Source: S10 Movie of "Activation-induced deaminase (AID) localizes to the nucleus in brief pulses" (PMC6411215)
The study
The authors use time-lapse imaging of single living human cells to follow where activation-induced deaminase (AID) is located. AID is a DNA-mutating enzyme that acts in the nucleus but was already known to be mostly cytoplasmic in cell populations.

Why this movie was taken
To follow two versions of AID in the same cells. Human HT1080 fibrosarcoma cells carry both AID-GFP (green, wild-type AID) and AID F193A-mCherry (red), a mutant whose nuclear export signal is disrupted so that it cannot leave by the CRM1 pathway. In their analysis the authors used the green signal to define the cell outline and the red signal to define the nuclear boundary. The cells are an unsynchronised, proliferating culture with no drug treatment described. One merged-colour panel from a DeltaVision microscope at 37°C and 5% CO2; one frame every 10 min for 24 h. Scale bar 90 µm; no clock is printed.

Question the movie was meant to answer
Do the nuclear levels of the two AID versions change over time in individual cells, and if so, how do any changes in one relate in time to the other?

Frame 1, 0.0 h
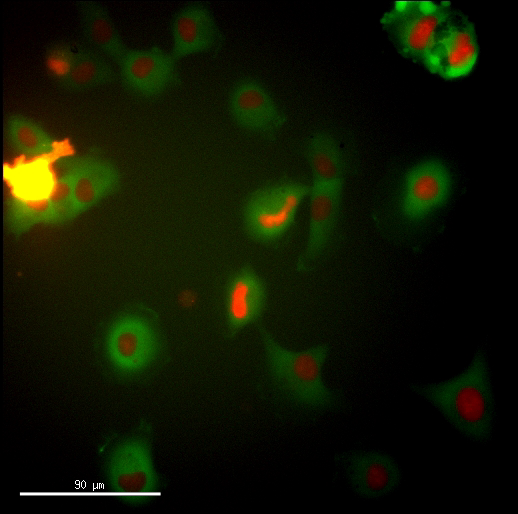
AID is small and can reach the nucleus, where it deaminates cytosines in DNA. From other work, import, cytoplasmic retention, CRM1-driven export and nuclear degradation together keep most of it cytoplasmic. Each cell here carries its own comparison: wild-type AID-GFP can be exported, whereas AID F193A-mCherry can enter but cannot use CRM1 to leave. Wild-type nuclear signal therefore reports the balance of all these processes, while the mutant's reports mainly entry against loss by degradation, along with expression. Following both over a day tests whether nuclear levels are steady or change, and whether the two versions change together.

At the start, most cells hold the expected division: AID-GFP fills the cytoplasm and is low in the nucleus, where the mutant is concentrated as a compact oval. The cells are not uniform, however. Two neighbouring cells have elongated or bent nuclei with much stronger mutant signal and apparently some overlapping AID-GFP, so both versions may be elevated there, although cell thickness could contribute. These bodies, over 20 µm long, look more like deformed nuclei than metaphase plates. A blebbed, vacuolated pair is probably stressed or dying, and the saturated mass cannot be read. One frame cannot separate stable differences between cells from passing nuclear pulses.

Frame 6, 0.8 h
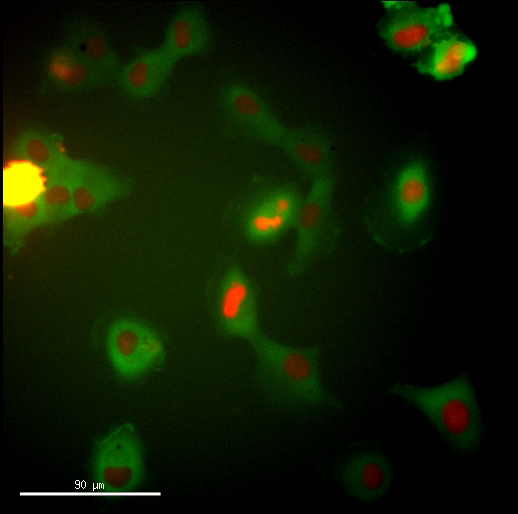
Most cells hold their AID distribution steady over these 50 minutes, with AID-GFP cytoplasmic and the export-blocked mutant nuclear, so import, export and degradation look near balance. One ordinary flat cell breaks that balance. In the end cell of the upper chain, AID-GFP fills the nucleus within one frame at 0.5 h, taking its ratio to cytoplasm from about 0.4 to 0.9, and has largely left by 0.8 h. Its mutant and its outline hardly change, so a brief burst of import or lapse of export is plausible; a small leak is also possible. The lobed-nucleus cell gains similar overlap at 0.7-0.8 h, but it is compact, so thickness competes, and its brightest mutant signal is saturated. Its nucleus has become knobbed, without chromosome separation, which supports a deformed nucleus over a metaphase plate.

One cell of the blebbed pair gains patchy AID-GFP overlap that fluctuates as the cell contracts, so overlying cytoplasm could explain it better than regulated import.

A faint mCherry-bearing body, probably cell debris, drifts against a rounded cell by 0.3 h and stays there. The cell's margin then spreads around it, perhaps beginning to engulf it.

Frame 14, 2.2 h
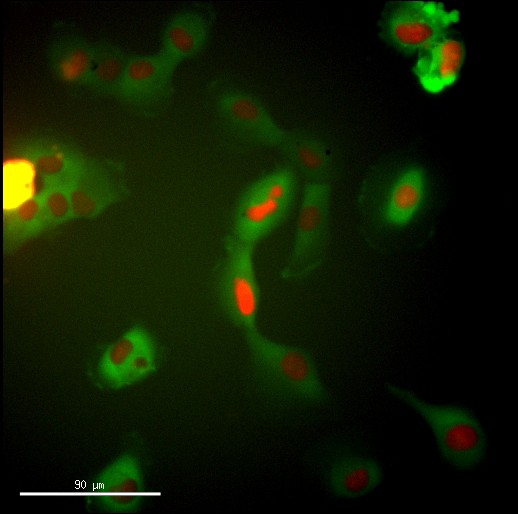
Most cells still hold wild-type AID in the cytoplasm and the export-blocked mutant in the nucleus while they migrate, so nuclear entry and loss remain near balance. The two cells rich in nuclear mutant keep that signal beyond two hours without dividing, so their high level is sustained. The cell with the lobed nucleus stretches from a compact form to meet the other, and the AID-GFP overlap of 0.7-0.8 h clears from its nucleus by about 1.5 h. Flattening could explain this, although renewed export is possible.

In the blebbed cell, nuclear AID-GFP overlap falls by 1.3 h, partly returns at 1.5 h and drops again as large blebs swell and shift. This favours overlying cytoplasm over nuclear rupture or regulated import, and shows the cortex is still contracting.

The left-hand cell probably engulfs the debris that drifted to it. The mCherry body can be followed without a break from outside the cell, through a granular patch, to a round AID-GFP-poor compartment beside the nucleus by 1.5 h. That origin favours a phagosome around foreign material over a micronucleus.

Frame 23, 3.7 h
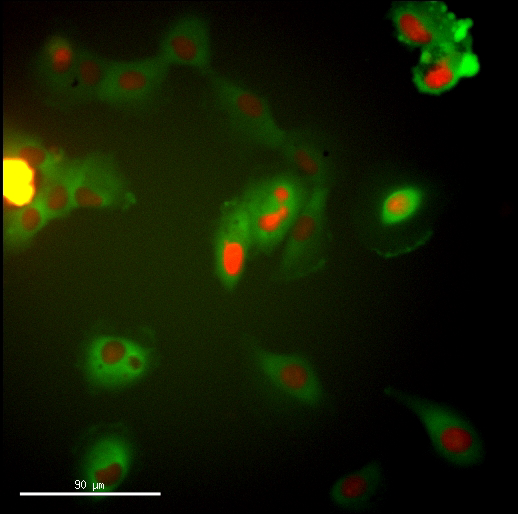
The lobed-nucleus cell briefly loses its AID partition. At 3.2 h AID-GFP enters all its nuclear lobes within one 10-min step, raising the ratio to cytoplasm from about 0.4 to 0.9, and it is back near baseline by 3.5 h. The mutant dims in the nucleus and gains in the cytoplasm at the same moment. Opposite exchange of the two proteins fits a brief opening of the nuclear envelope better than faster import, although vertical movement still competes. In other cells, transient envelope ruptures release nuclear reporters that can recover with a half-time near 13 min (PMC4962089). The lobes remain, with no mitotic separation. In the outer cell beside the saturated mass, AID-GFP also rises over the nucleus at 2.3-2.5 h and clears by 2.7 h.

The isolated cell with the broad lamella shows how shape can mimic import: its overlap fades as the body spreads toward 3.0 h and returns as the body compacts at 3.7 h.

The other mutant-rich cell releases its lower neighbour by 2.7 h and contracts toward its lobed partner, probably through actomyosin-driven retraction. In the left-hand cell, the probable phagosome keeps its mCherry signal.

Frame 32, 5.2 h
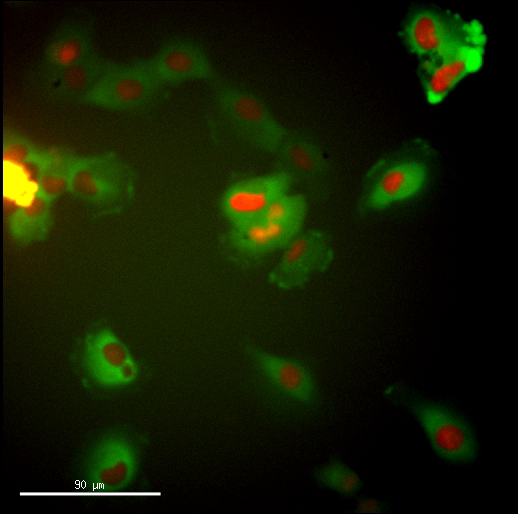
The end cell of the upper chain mixes its AID compartments without dividing. At 4.5 h AID-GFP fills its nucleus within one frame, from about half to slightly above the cytoplasmic level, while nuclear mutant drops by about a third. Both recover over roughly 40 minutes, and the adjoining cells stay sharp and unchanged. Loss of mutant alongside entry of wild type fits a brief nuclear-envelope leak followed by repair and re-import better than an import pulse, although local focus may add to the blur.

The cell at the lower edge divides, the first clear mitosis. Its nucleus is intact at 4.3 h, both versions are mixed by 4.5 h, a furrow is cutting the cell at 4.8 h, and weak mutant-containing nuclei are visible at 5.2 h, so re-import has probably begun.

The cell with the lobed nucleus gains AID-GFP from 5.0 h while its mutant dims, so leakage may be starting there too. Its partner has swung up beside it and both bodies have compacted, so thickness competes.

The isolated cell loses overlap after 3.7 h as its ruffled lamella moves to the opposite side.

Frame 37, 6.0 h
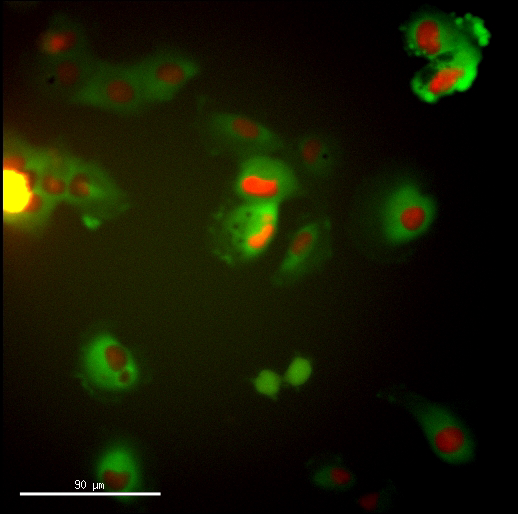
A second cell, in the lower centre, enters mitosis and loses its AID compartments. It still has a mutant-filled nucleus as it retracts at 5.3 h, but by 5.5 h both versions are mixed, so envelope breakdown falls between these frames. The cell is spherical by 5.7 h, and the two daughters present at 6.0 h show no distinct nuclei yet. The earlier daughters at the lower edge are further along: their nuclei now hold more mutant and little AID-GFP, consistent with re-import of both and export of only the wild type.

In the cell with the lobed nucleus, AID-GFP reaches cytoplasmic level in the lobes at 5.5-5.8 h. Nuclear mutant falls to about three quarters of its 4.8 h level at 5.5 h, the cytoplasm gains mutant, and the nucleus regains it by 5.8 h, before AID-GFP leaves. Small AID-poor vacuoles stay dark throughout, so blur or overlying cytoplasm alone cannot explain the filled nucleus. A leak, repair and re-import is the simplest reading; a wild-type pulse would not empty the nucleus of mutant.

The isolated cell again gains overlap while narrow (5.5-5.7 h) and loses it on spreading, restoring some weight to the shape explanation.

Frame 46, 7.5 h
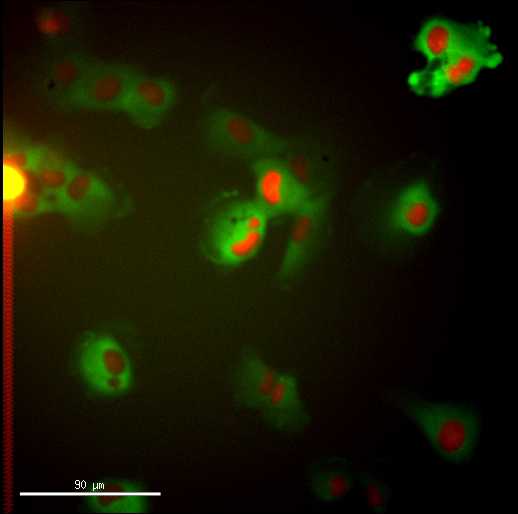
The lower-centre daughters rebuild their AID compartments as they leave mitosis. Both versions are still mixed at 6.0 h. Mutant-containing nuclei emerge faintly at 6.3 h, are distinct in both by about 6.5 h, and lie close together by 7.5 h as the cells flatten and AID-GFP becomes mainly cytoplasmic. This second division supports the earlier reading: new envelopes restore import, and probably only the wild type is exported again.

The cell with the lobed nucleus loses much of its AID-GFP overlap by 6.5 h while the mutant stays strong and a small rounded lobe becomes distinct. Loss of only the exportable version fits CRM1 export through a restored barrier. Its neighbour's nucleus turns about a quarter circle and stays mutant-rich.

In the blebbed pair's lower cell, overlap appears at 6.2-6.3 h, fades, and returns at 6.8-7.0 and 7.3 h, with clear frames between and at 7.5 h. The same reversals accompany contraction, so thickness remains likelier than repeated import. The isolated cell compacts with little gain in overlap, again weakening a shape-only explanation there.

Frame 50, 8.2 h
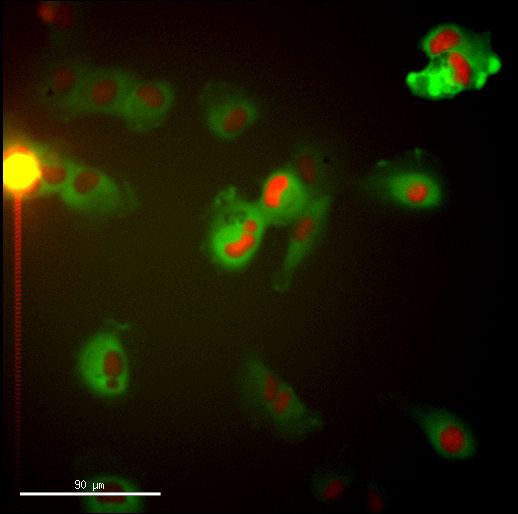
Most cells, including both new pairs of daughters, keep AID-GFP cytoplasmic and the export-blocked mutant nuclear, so the balance restored after mitosis is holding. The cell with the lobed nucleus also stays low in nuclear AID-GFP, but its total nuclear mutant has started to fall, by about 10% since 7.5 h, while ordinary neighbours hold level. Since the mutant cannot use CRM1, nuclear degradation is a plausible route of loss.

In the blebbed pair's lower cell, a bright cytoplasmic bulge covers only one edge of the nucleus at 7.8 h; overlap is broader at 8.0 h and gone by 8.2 h. That patchiness strengthens the case for overlying cytoplasm, since imported AID should spread through the nucleoplasm, though brief import at 8.0 h is not excluded.

The cell above the central group lets go between 7.7 and 7.8 h: its trailing end retracts within one frame, probably as adhesions fail under actomyosin tension. The isolated cell turns its long axis and forms edge ruffles, with little change in nuclear AID-GFP, so reshaping alone need not create overlap.

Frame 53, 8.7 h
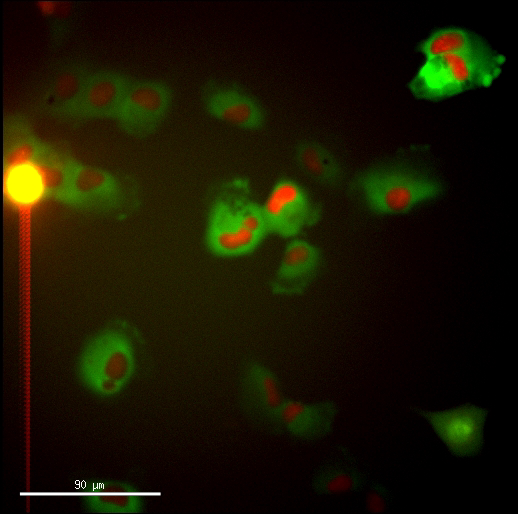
The cell at the lower right probably enters mitosis and loses its AID compartments. It still has a rounded, mutant-filled nucleus at 8.5 h. By 8.7 h the mutant is dispersed through the cell, and AID-GFP is no longer low at the centre but brightest there. Loss of both barriers within one 10-min step fits envelope breakdown, as in the two earlier divisions, better than import alone, which would not empty the nucleus of an export-blocked protein. The bright centre is probably the thickest part of a cell still angular and tethered by its tail. Nuclear rupture or a wild-type pulse remains possible until it rounds and divides.

In the central group, the spindle-shaped cell releases its upper end after 8.5 h and shortens abruptly, while its AID distribution holds. The isolated cell spreads broadly and its nuclear AID-GFP overlap falls slightly, as before on spreading. The lower-centre daughters move apart, each keeping a mutant-rich nucleus.

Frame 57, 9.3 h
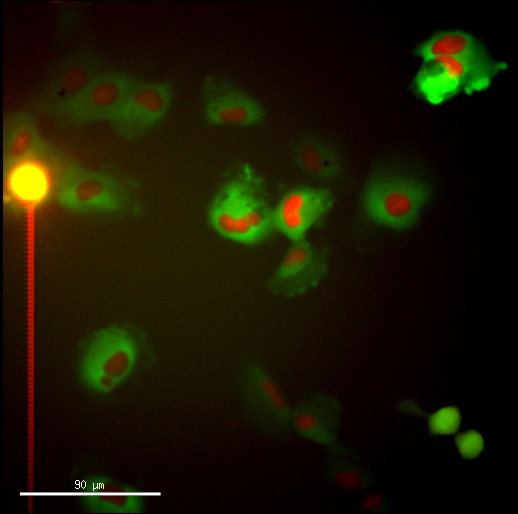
The cell at the lower right completes the third clear mitosis, confirming that its AID mixing at 8.7 h followed envelope breakdown rather than a wild-type pulse or nuclear rupture. It draws in from an angular, tethered form to a teardrop at 8.8 h and is nearly spherical by 9.2 h, with both AID versions spread throughout. Two round daughters are present at 9.3 h, so chromosome separation and furrowing probably fall largely within that last 10 min, about 40 min after mixing was first seen. Neither daughter has a distinct nucleus yet. A faint swelling remains on one daughter's old tether, perhaps the start of respreading along it.

The isolated cell becomes rounder in outline without a clear nuclear AID-GFP rise, so reshaping again does not force overlap. In the blebbed pair's lower cell, AID-poor compartments, probably vacuoles, become prominent around 9.0 h and then rearrange. The mutant-rich cell renews contact with its lower neighbour, which spreads a ruffled lamella.

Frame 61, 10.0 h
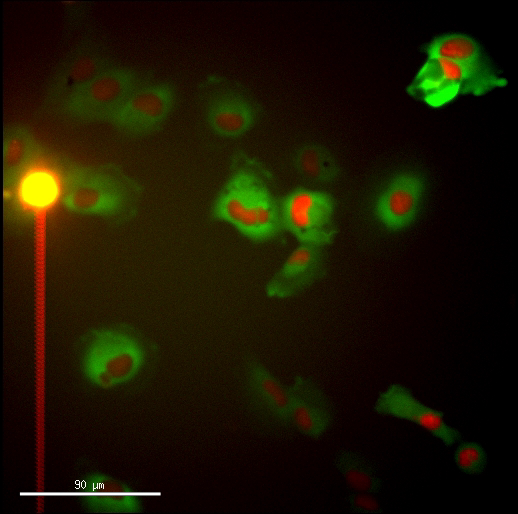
The newest daughters rebuild their nuclear barriers and sort the two AID versions within about 40 minutes. At 9.3 h both versions still fill each round cell. By 9.5 h the mutant is already gathering in faint nuclei, which sharpen by 9.7 h and are bright and compact by 9.8–10.0 h, while the cytoplasm loses its mutant signal and turns AID-GFP-dominated. Such rapid clearing points to import of existing mutant through new nuclear pores rather than fresh synthesis. AID-GFP overlaps the early nuclei and then fades, as expected if it enters too but CRM1 exports it, although flattening also thins the overlying cytoplasm. The upper daughter elongates along the old tether, supporting respreading there; its sister stays rounder yet sorts AID at a similar pace, so respreading is not required.

The isolated cell narrows with only slight nuclear AID-GFP overlap. In the blebbed pair's lower cell, large AID-poor compartments, probably vacuoles, leave AID-GFP in bright strands by 9.8 h.

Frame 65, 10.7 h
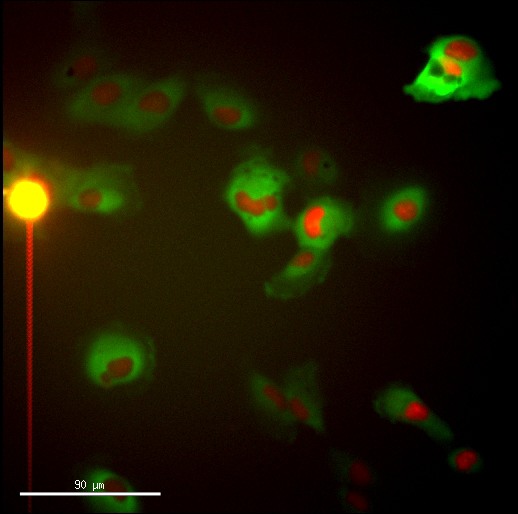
The newest daughters hold the barriers they rebuilt after mitosis: both nuclei stay rich in export-blocked mutant and low in AID-GFP through 10.7 h, about 80 minutes after the two round daughters were first seen. The upper daughter broadens its front and shifts its nucleus forward while its tail still points toward its compact sister, so polarised spreading does not disturb AID sorting.

The lobed nucleus, by contrast, is losing mutant slowly. Its total nuclear mutant is down by nearly 40% since 7.5 h, against about 10-15% in ordinary neighbours, while AID-GFP stays excluded. Leakage would let AID-GFP in, so nuclear degradation is likelier. In B cells AID is degraded faster in S and G2-M than in G1 (PMC4565580), so a cell-cycle change is one guess.

In the blebbed pair's lower cell, AID-GFP overlap returns at 10.2 h just as the large lower bulge collapses, is mostly gone by 10.3-10.5 h, and reappears at 10.7 h as the base widens. Cytoplasm pushed over the nucleus remains likelier than repeated import.

The mutant-rich cell keeps its bent nucleus while extending a new lamella away from its lobed partner, without a clear nuclear AID-GFP pulse.

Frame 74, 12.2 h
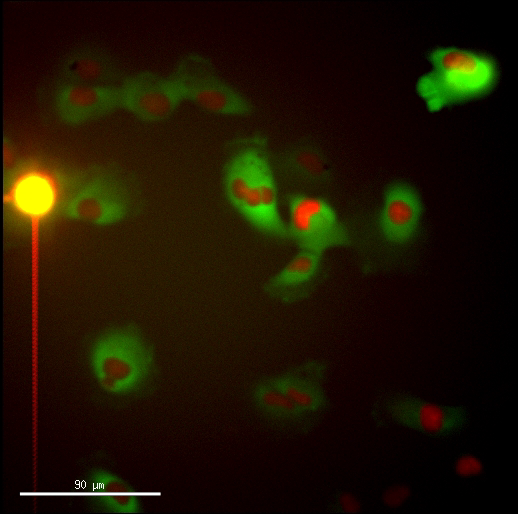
The blebbed pair's lower cell rounds up and appears to move across its neighbour, while most cells keep their AID compartments. Its nucleus can no longer be made out by 11.3 h as vacuoles crowd its lower tip. By 11.7 h it is a compact ball holding both AID versions, and by 12.2 h the bright mass lies on the neighbour's far side. AID-GFP overlap floods the neighbour's nucleus at 12.0 h as the mass crosses it, then clears partly, so overlying cytoplasm can closely mimic import. Death, cell engulfment or mitotic rounding could explain the ball; no daughters are visible.

The outer cell beside the saturated mass is a wild-type pulse candidate: nuclear AID-GFP jumps at 11.7 h and is gone 10 minutes later. The isolated cell is weaker evidence. Its nuclear AID-GFP climbs gradually to about half the cytoplasmic level by 11.2-11.3 h and falls by 11.8 h, its mutant brightens and fades roughly in parallel, and the cell is narrowest at the peak, so thickness is the likelier cause.

The lobed nucleus has now lost about half its 7.5 h mutant without gaining AID-GFP. The newest daughters flatten and their AID-GFP dims, while both nuclei retain the mutant.

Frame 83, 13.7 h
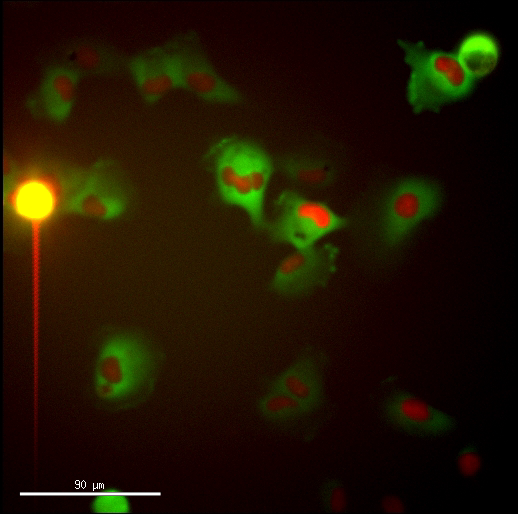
The blebbed pair separates into a living cell and a round, probably dying one. At 12.3 h the AID-GFP-rich mass lies over its neighbour's nucleus and floods it with overlap. By 12.7 h the mass protrudes beyond the neighbour, whose nucleus is again mutant-rich and AID-GFP-poor, confirming overlying cytoplasm rather than import. The ball shows a large AID-poor compartment, probably a vacuole, with AID-GFP crowded into a crescent, and has no distinct mutant-filled nucleus. It neither divides nor is enclosed, weakening my mitosis and engulfment options. The neighbour, still touching it, spreads a wider, ruffled front.

The left-hand cell at the lower edge probably enters mitosis: its nucleus is visible at 13.5 h, but by 13.7 h it is rounded and both AID versions are mixed in the visible part. Mixing of an export-blocked protein fits envelope breakdown, though the field edge crops the cell.

The mutant-rich cell's bent nucleus briefly gains AID-GFP at 13.0 h and then clears; its mutant is saturated, so any matching change could be hidden. This cell also gains a small AID-poor hole, probably a vacuole, from 13.3 h. The isolated cell broadens and draws out a tail without a pulse.

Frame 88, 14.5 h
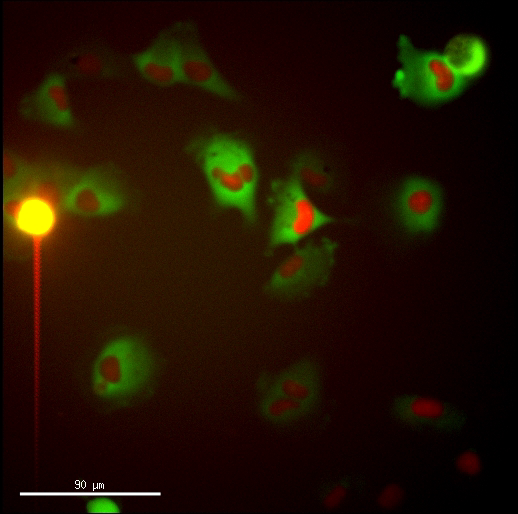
The cells keep wild-type AID cytoplasmic and the export-blocked mutant nuclear through another bout of movement and reshaping, with no clear pulse of either version. The isolated cell is a useful test: it withdraws its tail from about 13.8 h and is compact by 14.5 h, yet its nucleus stays AID-GFP-poor. Retraction of a tail therefore does not by itself bring AID-GFP into, or over, the nucleus; the height of the cell body probably matters more than its outline.

The mutant-rich cell swings its bent nucleus upright by 14.0 h and holds it beside its tapered tail while ruffles form at the opposite end, consistent with polarised migration. Its AID-poor hole breaks into smaller spots and largely disappears by 14.3 h, as a shrinking vacuole might. The lobed-nucleus cell moves away behind a ruffled front; small AID-poor spots there could be macropinosomes.

The probably dying ball's AID-GFP crescent and vacuole shift around as it presses against its neighbour, whose nucleus keeps its mutant. The rounded lower-edge cell shows no nucleus or division in its visible part.

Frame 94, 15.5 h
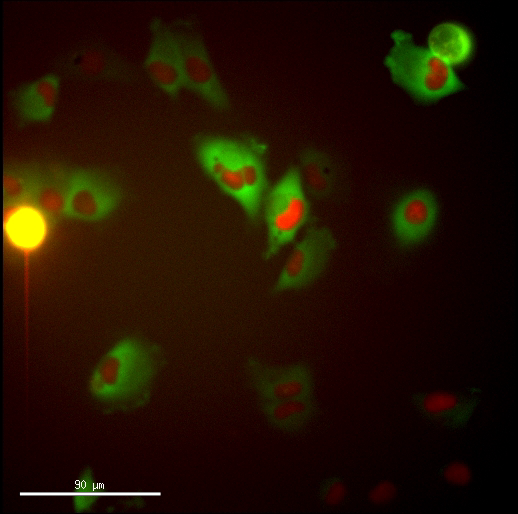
The mutant-rich cell completes the retraction its polarised shape suggested. Its thin tail still points toward the isolated cell at 15.0 h but is gone by 15.2 h, leaving a spindle-shaped body, probably because the rear adhesions failed under actomyosin tension. Its bent nucleus stays rich in export-blocked mutant and AID-GFP remains cytoplasmic, so abrupt contraction does not upset AID sorting.

The probably dying ball slides against its neighbour, and at 15.2–15.3 h AID-GFP overlap covers only the end of the neighbour's nucleus beneath it, clearing by 15.5 h. Such local overlap again indicates overlying cytoplasm rather than import. The ball's crescent gives way to a bright rim with a patchy interior, so its contents are still rearranging.

The rounded cell at the lower edge becomes irregular at 15.2 h and extends an angular process by 15.5 h. Respreading after mitosis is plausible, but no daughter pair is visible. The isolated cell spreads, then compacts, without a clear wild-type pulse.

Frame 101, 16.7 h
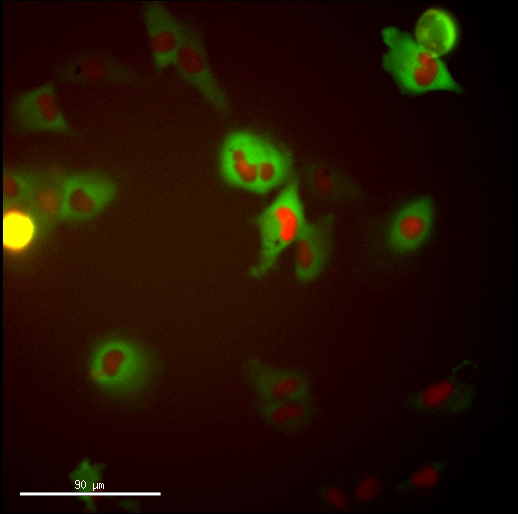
The cell with the lobed nucleus rounds up by withdrawing its rear. Its tapered tail still reaches the mutant-rich cell at 16.3 h, shortens by 16.5 h and is gone by 16.7 h, probably through actomyosin contraction as adhesions release. Its nuclear lobes keep the export-blocked mutant and stay low in AID-GFP, so compaction does not recreate the 5.5 h overlap; this favours real entry then. The mutant-rich cell extends an irregular process instead, without altering its AID sorting.

The middle cell beside the saturated mass shows a new interphase episode: AID-GFP fills its nucleus at 16.3 h and still obscures the nuclear boundary at 16.5 h. The adjoining cell keeps a sharply AID-poor nucleus in the same frames, which argues against defocus. The mass's glare prevents a reliable reading of its mutant, so a leak and an import pulse cannot be separated. The isolated cell gains slight overlap while narrowing, so shape still competes there.

The lower-edge cell spreads a ragged sheet, and faint mutant-containing patches appear at its base by 16.7 h. Mixing, respreading and now re-sorting fit mitosis, though a second daughter is not clearly seen.

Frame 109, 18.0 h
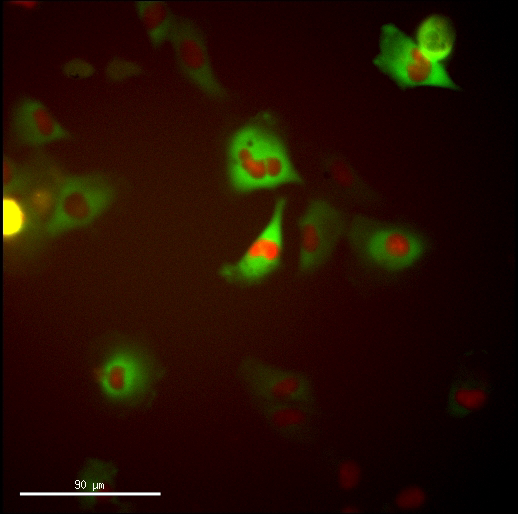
A faint cell in the upper left completes the fourth clear mitosis, losing its AID compartments on the way. Its mutant-filled nucleus is still recognisable at 17.2 h, but by 17.3 h both versions are mixed, so the nuclear envelope probably broke down within that step. The cell is compact at 17.5 h and two daughters lie apart by 17.8 h. Neither shows a distinct nucleus at 18.0 h, so re-import is not yet evident. One daughter keeps the dark inclusion seen before division; it is darker than the surrounding medium, so an opaque particle is likelier than a vacuole.

In the cells beside the saturated mass, the middle nucleus is AID-GFP-poor again by 17.2 h, and the outer nucleus partly fills at 17.5 h, then clears by 17.8 h.

The mutant-rich cell pulls away from both neighbours, drawing its contact with the lobed-nucleus cell into a tail that is free by 17.8 h. Its nucleus swings crosswise and shortens, probably under cytoskeletal force, yet keeps the mutant. The lobed-nucleus cell ruffles on its far side without a wild-type pulse.

At the lower edge, a mutant-filled nucleus becomes clearer beneath the ragged sheet, consistent with re-import after division.

